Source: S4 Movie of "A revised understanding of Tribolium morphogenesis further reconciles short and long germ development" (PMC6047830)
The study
The author uses live imaging, cell tracking and differential cell labelling in Tribolium embryos to ask which blastoderm cells give rise to the embryo and which to the extraembryonic tissue called the amnion.

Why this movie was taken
It is a long recording made with a new live imaging setup. mRNA for NLS-tdEos, a nuclear photoconvertible fluorescent protein, was injected before the blastoderm stage to label all nuclei. At the final uniform blastoderm stage a line of cells was photoconverted with a 405 nm laser. Magenta is unconverted protein, cyan is converted protein; overlap looks whitish. Imaging began about 0.5-2 h after conversion, so the line may already have shifted. Single panel: maximum intensity projection of one egg hemisphere, anterior left, ventral side of the egg at the bottom. The printed clock runs from 0 to 75 h, about 45 min per frame. Laser power was raised by hand about halfway, which increases brightness. No scale bar; temperature typically 25-28 °C.

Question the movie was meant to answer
Can an embryo and its labelled nuclei be followed over days of confocal imaging, and where are the labelled nuclei found over time?

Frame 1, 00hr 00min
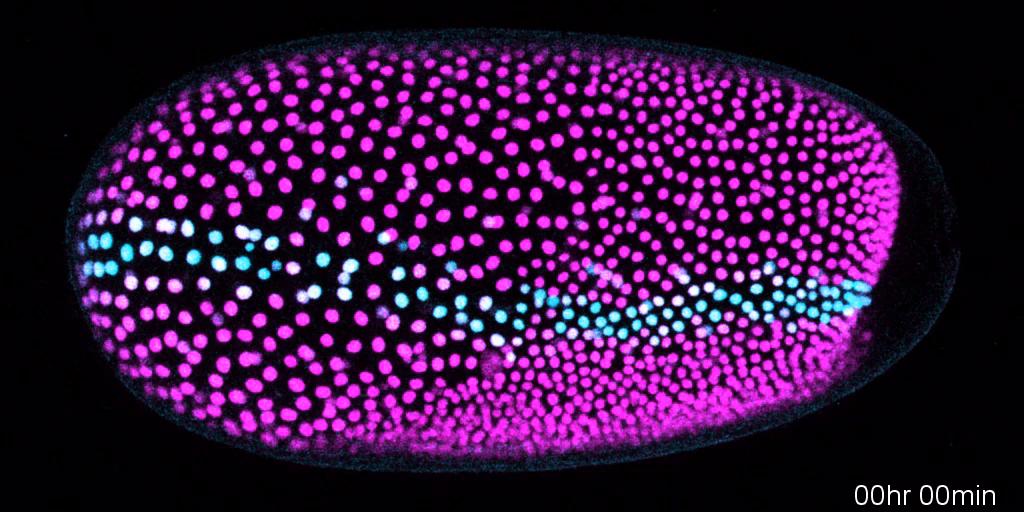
The *Tribolium* blastoderm is a single cell sheet wrapped around yolk. It is known to give rise to the embryo and to two extraembryonic tissues: the serosa, which comes to envelop the egg contents, and the amnion, which lines the embryo's ventral side. Normally the germ rudiment condenses and folds inward as the serosa spreads over it, and the germband then elongates, retracts and closes dorsally. NLS-tdEos marks every nucleus. Because conversion is permanent, the converted stripe acts as an inherited tag, diluted by new protein and division, that tests where lateral blastoderm cells end up.

The blastoderm is no longer uniform. Anterior nuclei are large and widely spaced, as expected of presumptive serosa, while ventral and posterior nuclei are smaller and tightly packed, as expected of the condensing germ rudiment. The stripe crosses both domains. It is sparse and broken anteriorly but compact and displaced ventrally in the posterior half, so cells have probably already moved since conversion. The posterior tissue stands clear of the eggshell, consistent with early contraction or folding there, though no fold is yet resolved. Small, dim converted nuclei scattered beside the stripe may be yolk nuclei converted beneath the surface; a projection cannot confirm their depth.

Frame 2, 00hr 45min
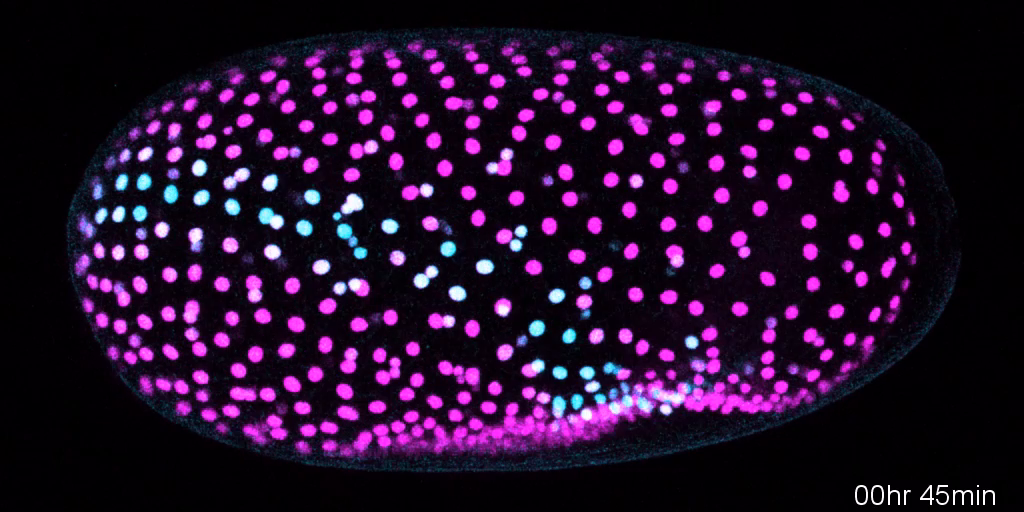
The serosa is spreading over the yolk and around the posterior pole while the germ rudiment contracts toward the ventral side. Large, widely spaced nuclei now cover the posterior flank, where smaller nuclei were closely packed, and dense tissue remains only as a narrow ventral band. Such rapid thinning fits cells flattening and sliding as a sheet; in *Tribolium*, serosal cells are known to stop dividing and become polyploid.

The converted line has been sheared apart. Its anterior nuclei have shifted dorsally and separated but stay in the surface sheet, marking them as serosa. Its posterior nuclei, previously reaching the posterior end of the tissue, have moved ventrally and anteriorly and crowded into the band, so they probably belong to the embryo or amnion. Unconverted cells now lie over their former position. The posterior rudiment has probably folded inward beneath the serosa, but the projection cannot separate these layers or show whether the serosa has closed ventrally.

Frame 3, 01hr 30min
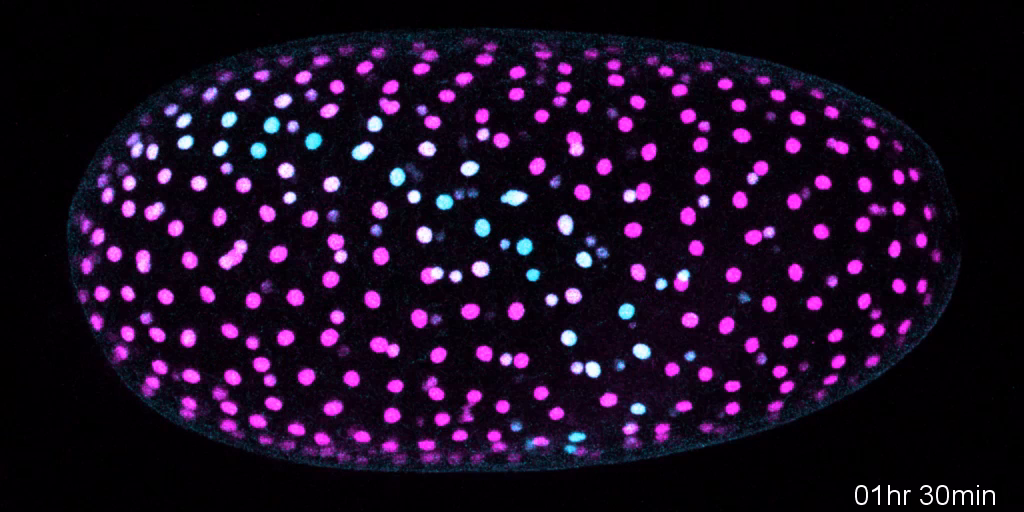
The serosa now covers the whole visible hemisphere, and the germ rudiment has left the surface. The dense ventral band is gone. In its place, large nuclei with wide, fairly even spacing run down to the ventral edge, as expected if serosal cells have flattened and spread over the condensed rudiment. The rudiment has probably sunk out of view on the ventral side, under serosa. The ventral midline is hidden, so final closure of the serosa is inferred.

The converted nuclei have moved dorsally along nearly the whole line, yet they still form a loose diagonal, so the sheet moved together with little mixing. Ventral expansion of the serosa could push it this way, but the egg contents rolling within the shell would look similar. Several converted nuclei now on the posterior flank probably came from beside the band, so part of that group was serosal, not embryo or amnion as I suggested. The most crowded converted nuclei are no longer visible, leaving their fate open.

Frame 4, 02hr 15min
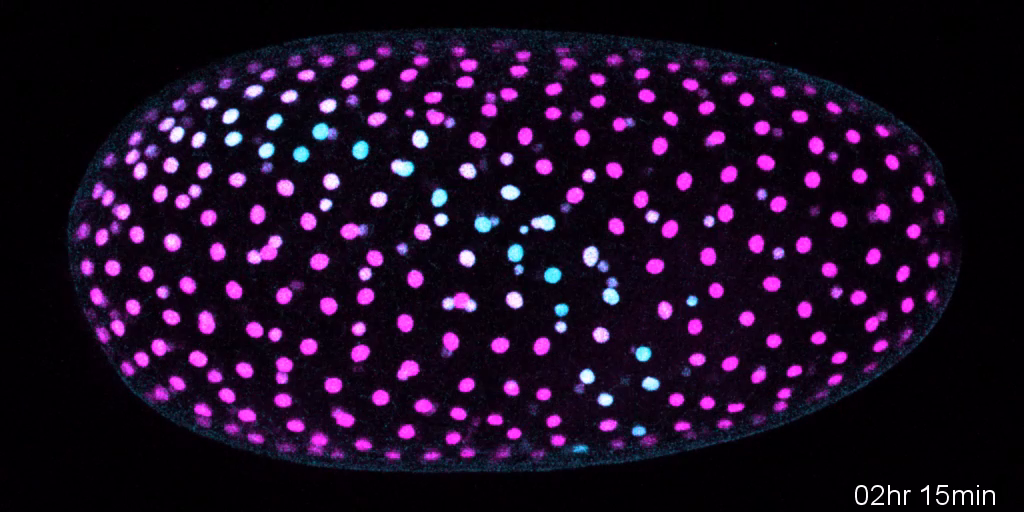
The serosa is now a coherent sheet on the move. Anterior nuclei slide towards the posterior, while converted nuclei further back travel increasingly ventrally, yet most neighbours keep their order and spacing. The converted diagonal therefore shifts and bends without breaking up. I see no clear divisions, consistent with serosal cells having left the cell cycle; in other *Tribolium* embryos the serosa also spreads without dividing (PMC6794076).

The smaller nuclei between the serosal nuclei are probably yolk nuclei just beneath the sheet. Unlike the serosal nuclei, they cannot be matched confidently from one frame to the next, so whether the outer yolk is carried along with the serosa or slips beneath it stays open. Ventral traction as the serosa closes, or flow and rotation of the egg contents, could drive the sheet; the frames do not separate them. The posterior converted nuclei have reversed their earlier dorsal shift, which weakens my idea that ventral serosal expansion pushed them dorsally.

No condensed embryo is visible, so the fate of the missing crowded converted nuclei remains open.

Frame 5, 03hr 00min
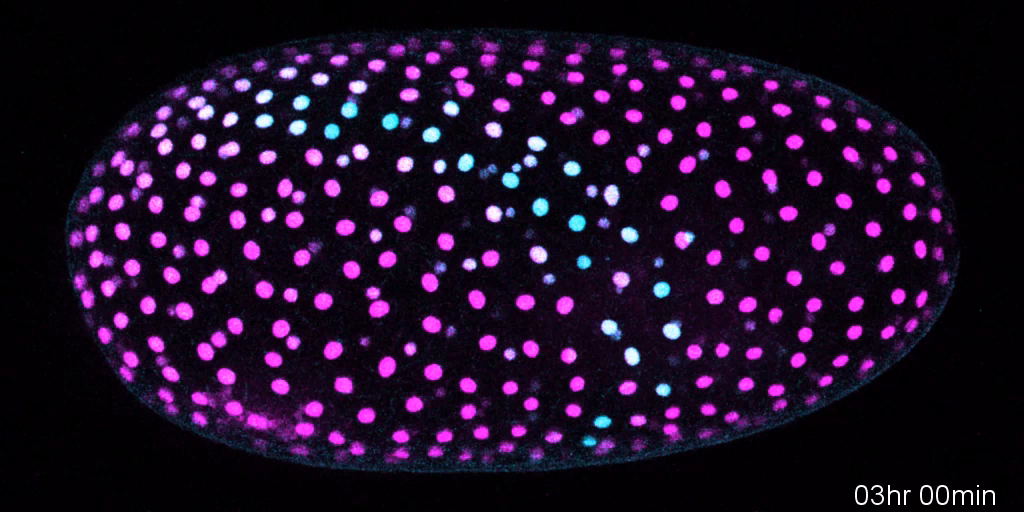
The serosa keeps moving as one coherent sheet, but its circumferential travel has reversed. Almost all its nuclei have shifted dorsally and slightly posteriorly, with posterior nuclei moving roughly twice as far dorsally as anterior ones. The converted diagonal is swung and carried dorsally without losing its order, and another converted nucleus has come into view at the ventral edge. I see no clear divisions.

This reversing motion argues against steady ventral traction from serosal closure. It better fits the egg contents rolling back and forth about the long axis with some twist, perhaps driven by yolk contractions, which these frames cannot show. The small, presumed yolk nuclei still cannot be followed individually across the gap, so the sheet could equally be turning over the yolk rather than with it.

A hazy, crowded patch of nuclei has appeared at the anterior ventral margin. It may be the edge of the embryo's head beneath the serosa, brought into view by the roll, but its depth and identity remain uncertain.

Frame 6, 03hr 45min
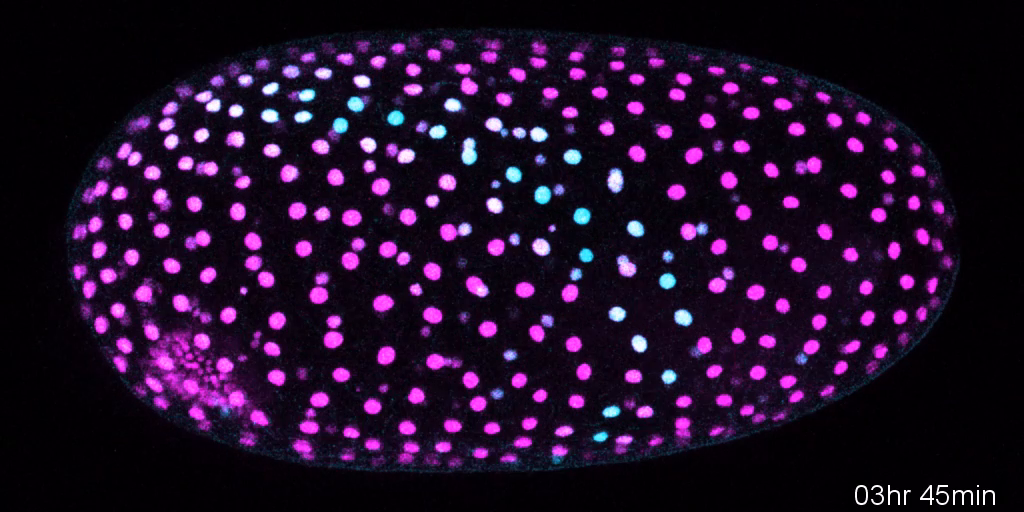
The embryo's head region is probably now showing beneath the serosa. The hazy patch at the anterior ventral margin has become a cluster of small, tightly packed nuclei, with large, evenly spaced serosal nuclei lying across it. Small crowded nuclei fit proliferating embryonic tissue, possibly including amnion, beneath a flat serosa that no longer appears to divide.

The patch has spread well up the anterior flank, while the serosal nuclei over it have moved only a short way dorsally. Rolling of the whole egg contents, which I suggested had brought it into view, therefore cannot be the full explanation. The embryo is probably sliding beneath the serosa, widening its head lobe or rising towards the surface; the projection cannot separate these.

Elsewhere the serosa continues its dorsal and, towards the rear, slightly posterior drift, and the converted diagonal keeps its order. Faint converted signal at the cluster's ventral edge could be embryonic or yolk nuclei, so the missing crowded nuclei remain untraced.

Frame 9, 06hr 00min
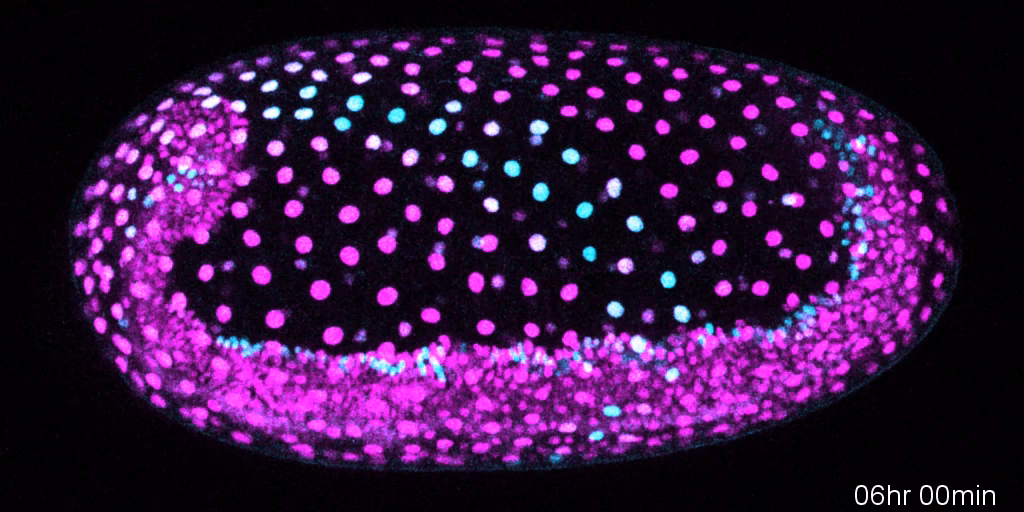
The embryo has come into view as a continuous germband beneath the serosa, with a head lobe, a ventral trunk and a posterior end curving up around the pole. It appeared abruptly by 04hr 30min. Since then the head lobe and trunk margin have risen dorsally by roughly a seventh to a sixth of the egg's width. The posterior end has risen only about half as far and has also drawn towards the pole. The serosal nuclei above, including the converted diagonal, have barely moved, so the embryo is sliding beneath a nearly stationary serosa. Embryo and yolk rolling together probably account for much of this, but the smaller posterior shift needs something more, such as germband lengthening, widening or rising towards the surface.

The missing crowded converted nuclei now have a likely location. Small converted nuclei line the trunk's lateral margin and the inner edge of the posterior end, with a small cluster within the head lobe. The stripe thus supplied both serosa and germband margin. That margin is where embryo and amnion should meet, so these cells could be either dorsal ectoderm or amnion; a projection cannot separate the layers.

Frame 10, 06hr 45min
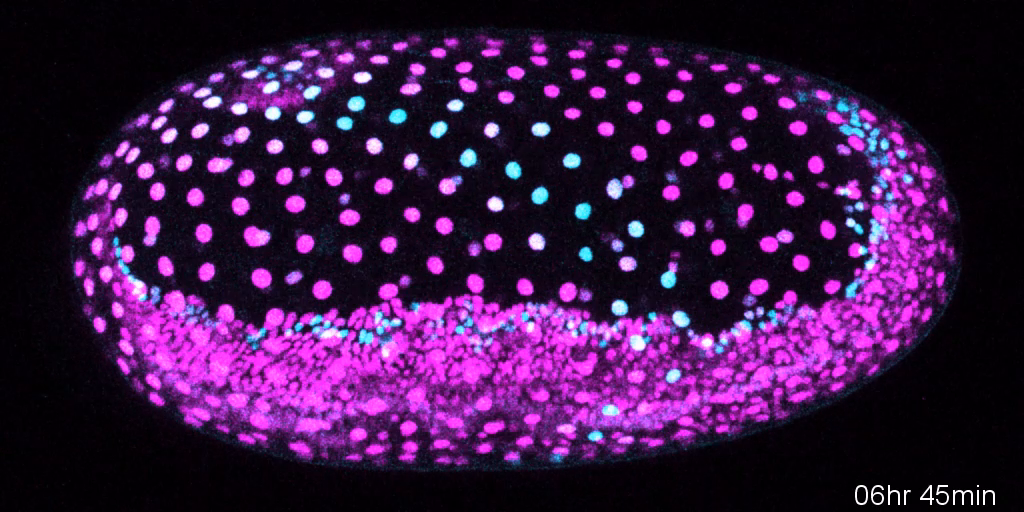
The embryo is changing position beneath an almost stationary serosa, most strongly at its anterior end. The head lobe has left the anterior flank, exposing regularly spaced serosal nuclei with only scattered yolk nuclei beneath. Crowded tissue with a few small converted nuclei now lies near the dorsal margin, farther back, and is probably the same lobe.

The trunk margin has risen more modestly, its anterior converted nuclei shifting anteriorly and dorsally, while the posterior converted edge has moved slightly toward the posterior pole. Simple rolling, which I favoured, would not by itself move the two ends apart. Rolling combined with germband elongation around the poles is more likely, but the hidden side prevents a length measurement.

Converted nuclei still follow the germband edge, now including its anterior curve. Along part of the trunk, unconverted nuclei lie dorsal to them, so the tag does not always mark the outermost cells. This could be amnion beside or folded over dorsal ectoderm; the projection cannot tell.

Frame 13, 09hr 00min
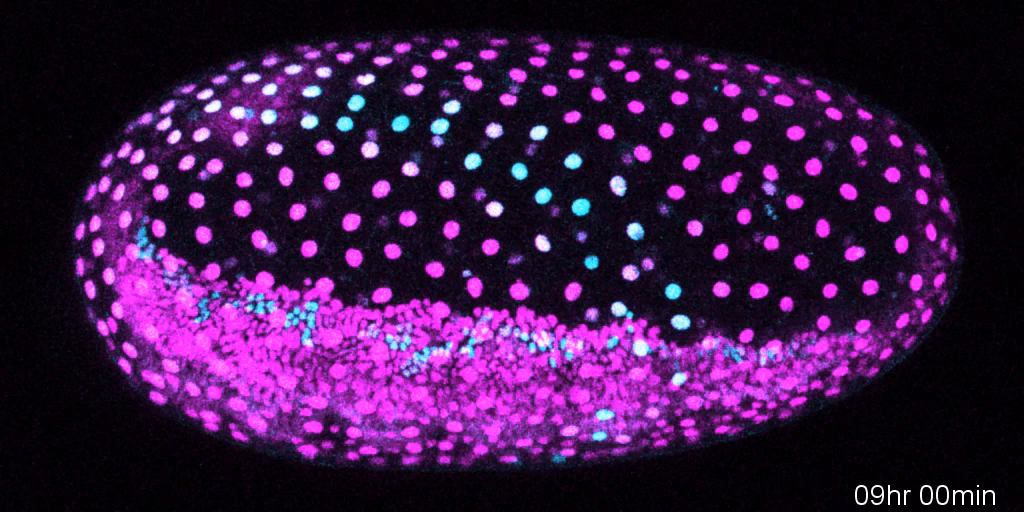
The germband's posterior end has slipped off the visible flank while the serosa over it stayed almost still. Its converted edge withdrew towards the pole and dorsal margin within the first 45 min and had gone by 08hr 15min, leaving only evenly spaced serosal nuclei and scattered yolk nuclei. Meanwhile the anterior trunk margin rose dorsally and the posterior trunk margin dropped slightly. Whole-body rolling cannot move the two ends in opposite directions; a twist beneath the serosa, with narrowing as the germband elongates, is more likely. The posterior end may now lie on the hidden side or deeper in yolk. The presumed head lobe has also blurred and lost its distinct converted nuclei, so it too has probably sunk or turned away.

Along the trunk, converted nuclei now form a broken chain of clusters, probably through local division and rearrangement. Unconverted nuclei, some larger, lie dorsal to much of the chain. These outer cells may be amnion, leaving the tag nearer the dorsal ectoderm, but some could be overlying serosa.

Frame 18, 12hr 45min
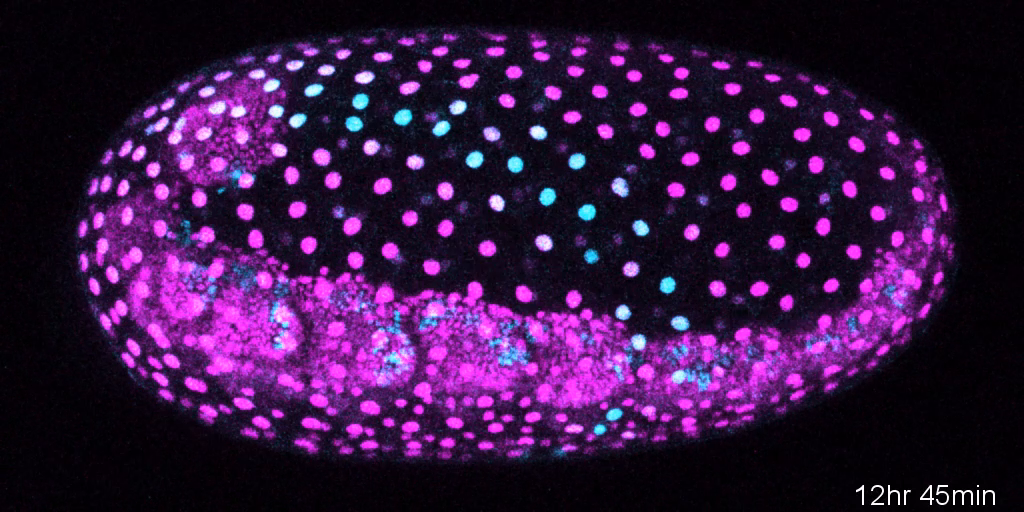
The germband is now building its limbs beneath an almost stationary serosa. From about 10hr 30min its lateral ectoderm rounds up into repeated bulges, and by 12hr 45min several have crowded rims and dark furrows behind them, as expected of limb buds growing from successive segments. Whether they are mouthparts or legs is uncertain.

The broken chain of converted nuclei has been drawn into this pattern. Several clusters stretched ventrally and now lie within the buds, often near their posterior rims. At least these cells are therefore probably embryonic ectoderm rather than amnion; division and rearrangement during outgrowth could explain their new arrangement. The unconverted nuclei dorsal to them may still be dorsal ectoderm or amnion.

The head lobe has returned to view, with a small converted cluster at its edge, and from 09hr 45min trunk tissue carrying converted nuclei curved back up around the posterior pole. The disappearance of both ends was therefore temporary, consistent with twisting or changing depth. Ventrally, dense tissue has withdrawn, perhaps because the germband is narrowing or tilting.

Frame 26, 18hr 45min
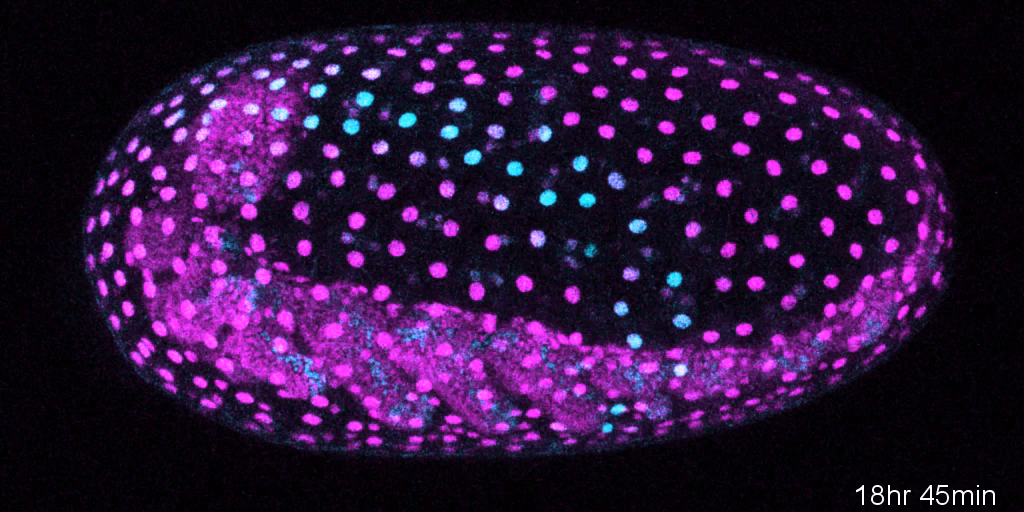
The embryo's limb buds are elongating into appendages beneath a nearly stationary serosa. Short, rounded buds at 12hr 45min lengthen gradually towards the ventral side and the rear. By 16hr 30min they form slanted lobes with deep furrows between them, and by 18hr 45min several tips lie near the ventral edge of view. The three longest are probably thoracic legs, with mouthparts ahead of them, though I cannot count segments securely. Division and cell rearrangement probably drive this outgrowth; neither is resolved.

Converted clusters are carried out with the tips, while others stay near the limb bases and dorsal margin. This strengthens the case that much of the tag is embryonic ectoderm. A thin, scalloped rim of unconverted nuclei borders the trunk dorsally and could be amnion or dorsal ectoderm.

The trunk margin has not advanced dorsally, so dorsal closure is not evident. Its slight ventral shift late on, under still serosal nuclei, suggests the embryo rolled a little. The head lobe has extended, and small presumed yolk nuclei keep rearranging.

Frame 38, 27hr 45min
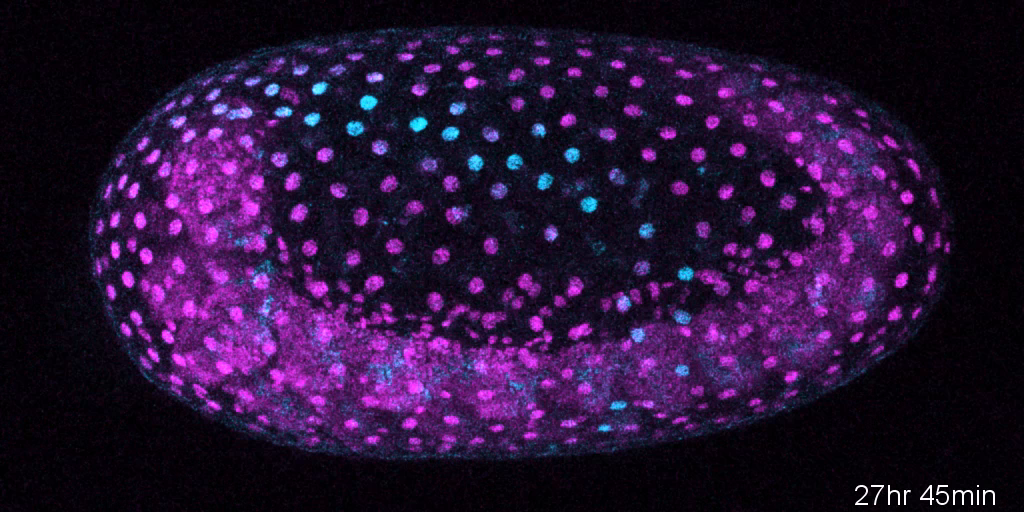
The germband is broadening around the posterior pole while a looser belt of cells emerges along its dorsal margin, all beneath a nearly still serosa. The abdomen widens most after 23hr 15min, from a thin band to thick tissue curving onto the dorsal side, with converted patches at intervals, probably in successive segments. Shortening and widening at the onset of retraction could explain this, but its tip has not clearly withdrawn, so twisting or rising towards the surface remains possible.

From about 20hr 15min the scalloped rim loosens into scattered unconverted nuclei, smaller than serosal ones but larger and sparser than embryonic ones. By 27hr 45min they span the gap between the trunk and bare yolk, and a few border the abdomen. They are probably amnion, flattening or stretched as the mid-trunk edge shifts slightly ventrally. The smaller converted nuclei stay mostly within the germband, strengthening their embryonic identity. The slanted limbs are now indistinct, probably because they turned ventrally. Dorsal closure is still not evident.

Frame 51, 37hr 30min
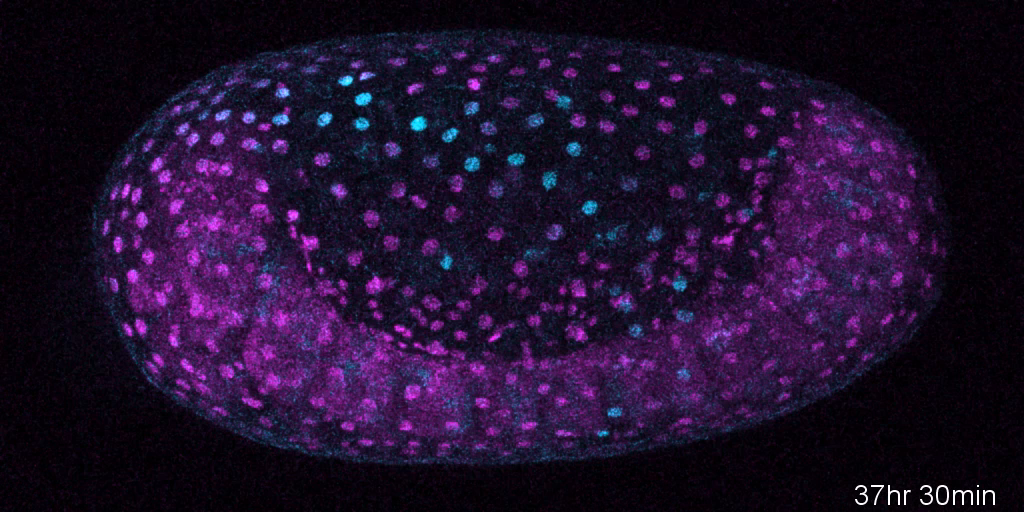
The germband is retracting, and its abdomen is settling into the posterior end of the egg beneath a nearly still serosa. At 27hr 45min a strip of abdomen still curved forward along the dorsal side. By 33hr 00min, mostly after 30hr 45min, that strip had withdrawn and the abdomen had become a broad block, which then filled in around the pole. This supports the retraction I left uncertain: the axis shortens as the abdomen widens, probably through cell rearrangement and shape change.

The presumed amnion remains a loose belt between embryo and bare yolk. Some of its nuclei now lie in files along the head and trunk margins, several of them elongated, so these cells may be stretched along the edge or seen edge-on. Converted patches persist, faintly, within the germband. A converted nucleus newly visible over mid-yolk is probably a wandering yolk nucleus. The trunk margin has not advanced dorsally and the serosa remains intact, so dorsal closure has not visibly begun.

